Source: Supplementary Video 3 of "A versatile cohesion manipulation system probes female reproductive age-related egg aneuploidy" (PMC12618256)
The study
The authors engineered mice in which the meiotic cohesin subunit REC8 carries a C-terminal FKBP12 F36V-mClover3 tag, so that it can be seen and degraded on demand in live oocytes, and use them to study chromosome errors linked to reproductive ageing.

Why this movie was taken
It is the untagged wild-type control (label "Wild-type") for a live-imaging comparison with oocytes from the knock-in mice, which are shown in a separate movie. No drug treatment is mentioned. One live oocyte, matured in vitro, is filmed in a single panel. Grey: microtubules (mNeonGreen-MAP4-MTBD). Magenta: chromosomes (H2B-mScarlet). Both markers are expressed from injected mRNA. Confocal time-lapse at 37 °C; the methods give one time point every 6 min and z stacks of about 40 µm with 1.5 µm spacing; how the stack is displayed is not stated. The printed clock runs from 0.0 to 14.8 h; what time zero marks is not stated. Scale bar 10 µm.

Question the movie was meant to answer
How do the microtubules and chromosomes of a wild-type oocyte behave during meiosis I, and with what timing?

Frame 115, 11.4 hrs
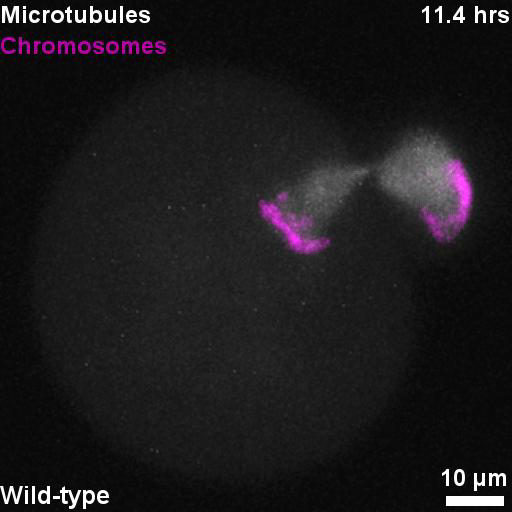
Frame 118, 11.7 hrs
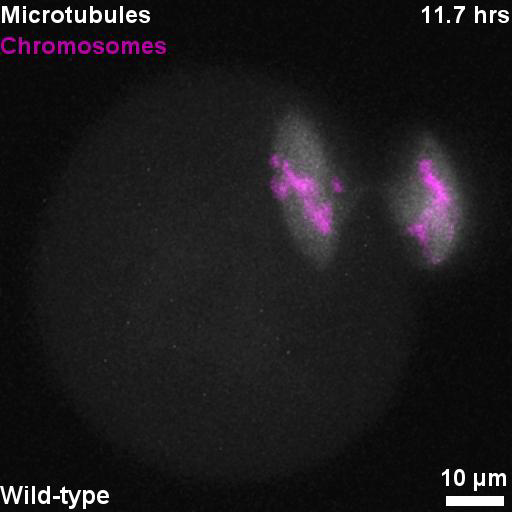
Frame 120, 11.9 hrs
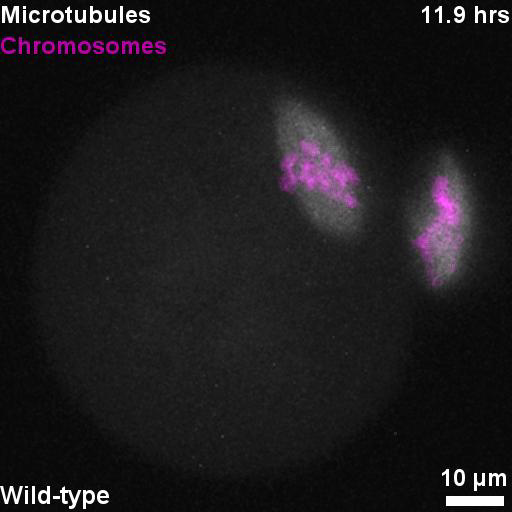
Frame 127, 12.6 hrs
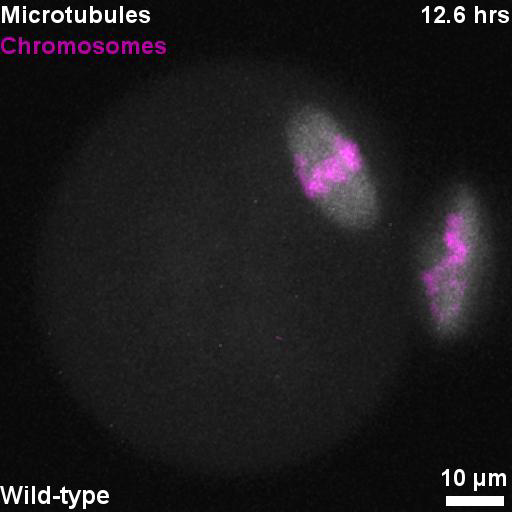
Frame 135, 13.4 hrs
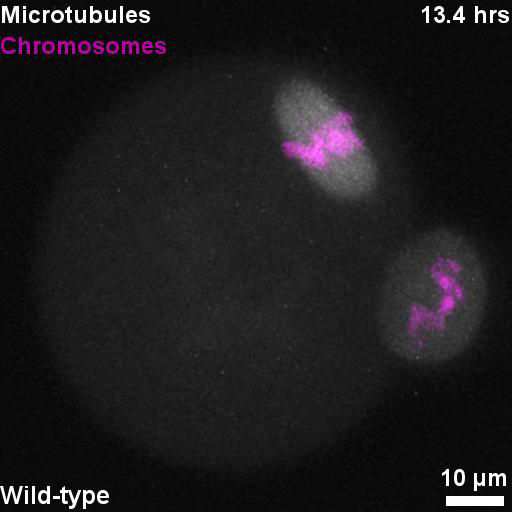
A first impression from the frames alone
The polar body's spindle-like array grows longer than the cell's rounded diameter, so it probably stretches the cell. According to the notes the array lengthens from about 24 to 38 µm, and at 13.1 h it is long with pointed ends. Once the array collapses, the body rounds to about 19 by 24 µm. The array was therefore longer than the relaxed cell, which implies that microtubules pushed the cell into a spindle shape. No chromosome plate ever forms, so elongation is not balanced by ordinary bioriented tension. Membrane stress at the pointed tips could have triggered the later collapse; that is a guess.

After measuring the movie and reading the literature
Growing microtubules probably stretch a polar body
In one mouse egg, the small discarded sister cell (first polar body) becomes long and pointed as its microtubule bundle outgrows the cell's later rounded length, then turns oval within one 6-minute interval as the bundle vanishes, so the microtubules probably, but not provably, held it stretched.

No membrane label, drug or 3D stack is available, so the cause is untested. What can be seen is this.

After the wild-type egg divides, its first polar body forms a two-ended microtubule array that keeps growing: 22.1 µm at 11.7 h, 26.1 µm at 12.7 h and 35.8 µm at 13.3 h at one fixed threshold. Growth is slow, 3.8 µm/h, then fast, 17.8 µm/h. A brightness-adjusted edge gives shorter lengths but the same course, 21.2 to 31.0 µm. Meanwhile the egg radius, the egg's own spindle and the polar body chromatin keep their size, so this is not scale, focus or tilting.

The cell outline follows. The top tip ends sharply at background; the bottom tip fades more slowly, so a rim of 1-2 µm of dim cytoplasm there cannot be excluded. Six minutes later the filaments are gone and the body is a diffuse oval about 24.5 by 18.3 µm. The array was therefore 34-60% longer than the rounded cell. The simplest account is a strut that stretched a soft cell, about 65% likely for this cell.

Several results limit that. The release was seen once. Array loss and rounding fall in one interval, so their order is unknown, and the apparent volume rises at the collapse at every threshold, so swelling may have contributed. The array lies nearly tangential to the egg, so the space under the zona may guide it.

The knock-in oocyte is only a partial repeat. Its polar body array lengthens from 15.5 to 26.7 µm, and the dim outline widens from 21.9 to 30.2 µm, late on by advance of one end while chromatin stays put. But the bundle hooks, with dim signal on its concave side, and the cell neither becomes a lemon nor collapses by 14.8 h. So lengthening is 2 of 2; pointed stretching and release are 1 of 2. Elongation alone is not shown to burst a polar body, and the first reader's tip-stress idea is not supported.

The paper does not mention this, and its figure stops at anaphase. Lemon shapes made by internal microtubule bundles are known in yeast nuclei, and bundles that bend along membranes in synthetic vesicles. What remains new is the setting, a separated mammalian polar body, for which ten searches of open papers found no report. A membrane marker with nocodazole added before 13 h would decide it: the cell should shorten while still intact.

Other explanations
1. Squeezing under the zona shapes the cell and the array fills it (about 15% as main cause). For: axis 74-78 degrees from radial, nearly tangential; the zona is not visible. Against: rounding at f135 with no visible change of the egg. Confinement may set the direction.
2. Array loose inside a larger dim cell (about 7% in wild type). Against: sharp top tip; for: slow decay at the bottom tip. In the knock-in this is partly the case or cannot be excluded.
3. Cortical contraction lengthens the cell (about 10%). No actin label, not excluded.
4. Rotation, focus or display artefact (about 3%). Against: steady chromatin, egg and egg spindle; three edge definitions agree.
5. Separate question, the collapse: membrane failure or ion influx first, dissolving microtubules and swelling the cell (about 50%). Compatible with earlier pushing, but weakens rounding as proof of it. Volume rise is for it; threshold dependence leaves it open.

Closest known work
Nearest opened: PMC1993828 (passages). A microtubule bundle lengthening inside the fission yeast nucleus turns it from near-spherical to lemon to lemon with tethers; the paper also cites microtubules deforming lipid vesicles. Same: internal bundle, pointed compartment. Differs: nucleus rather than whole cell, no sudden release. What is left as new is the setting, an extruded mammalian polar body, and the release in one cell.
PMC12084157 (passages): extensile motor-driven bundles deform vesicles and run along the membrane, resembling the knock-in hook; synthetic.
PMC6168559 (passages): mouse meiosis I; protrusion is F-actin driven and only partly due to spindle elongation. Concerns extrusion, not the separated polar body.
PMC3179692 (passages): cortical protrusion persists in nocodazole, a caution against assuming microtubules; polar bodies are destined to degenerate.
PMC10775986 (opening only): spindle bending without crosslinkers in C. elegans oocytes.
Ten searches of open papers returned no report of a separated polar body stretched by its own array.

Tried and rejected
Steepest-gradient edge length was noisy (15.7-25.3 µm over f119-128) and was replaced by half-maximum. Solid-of-revolution volume assumes axial symmetry and depends on threshold; reported as evidence against, not relied on. A check failed and was rerun as a check (output truncated at f135; a check supplies the rest). Values from f139 on in a check pick up another object. In a check text and the bridge spoiled low-threshold masks; only thresholds 55 and 75 after f124 are used. Chromatin shortening at the collapse (about 17 to 15 µm) is within frame-to-frame spread. My first claim that no cytoplasm lies beyond either tip was too strong and is narrowed to the top tip. Tip stress as cause of collapse: not supported.

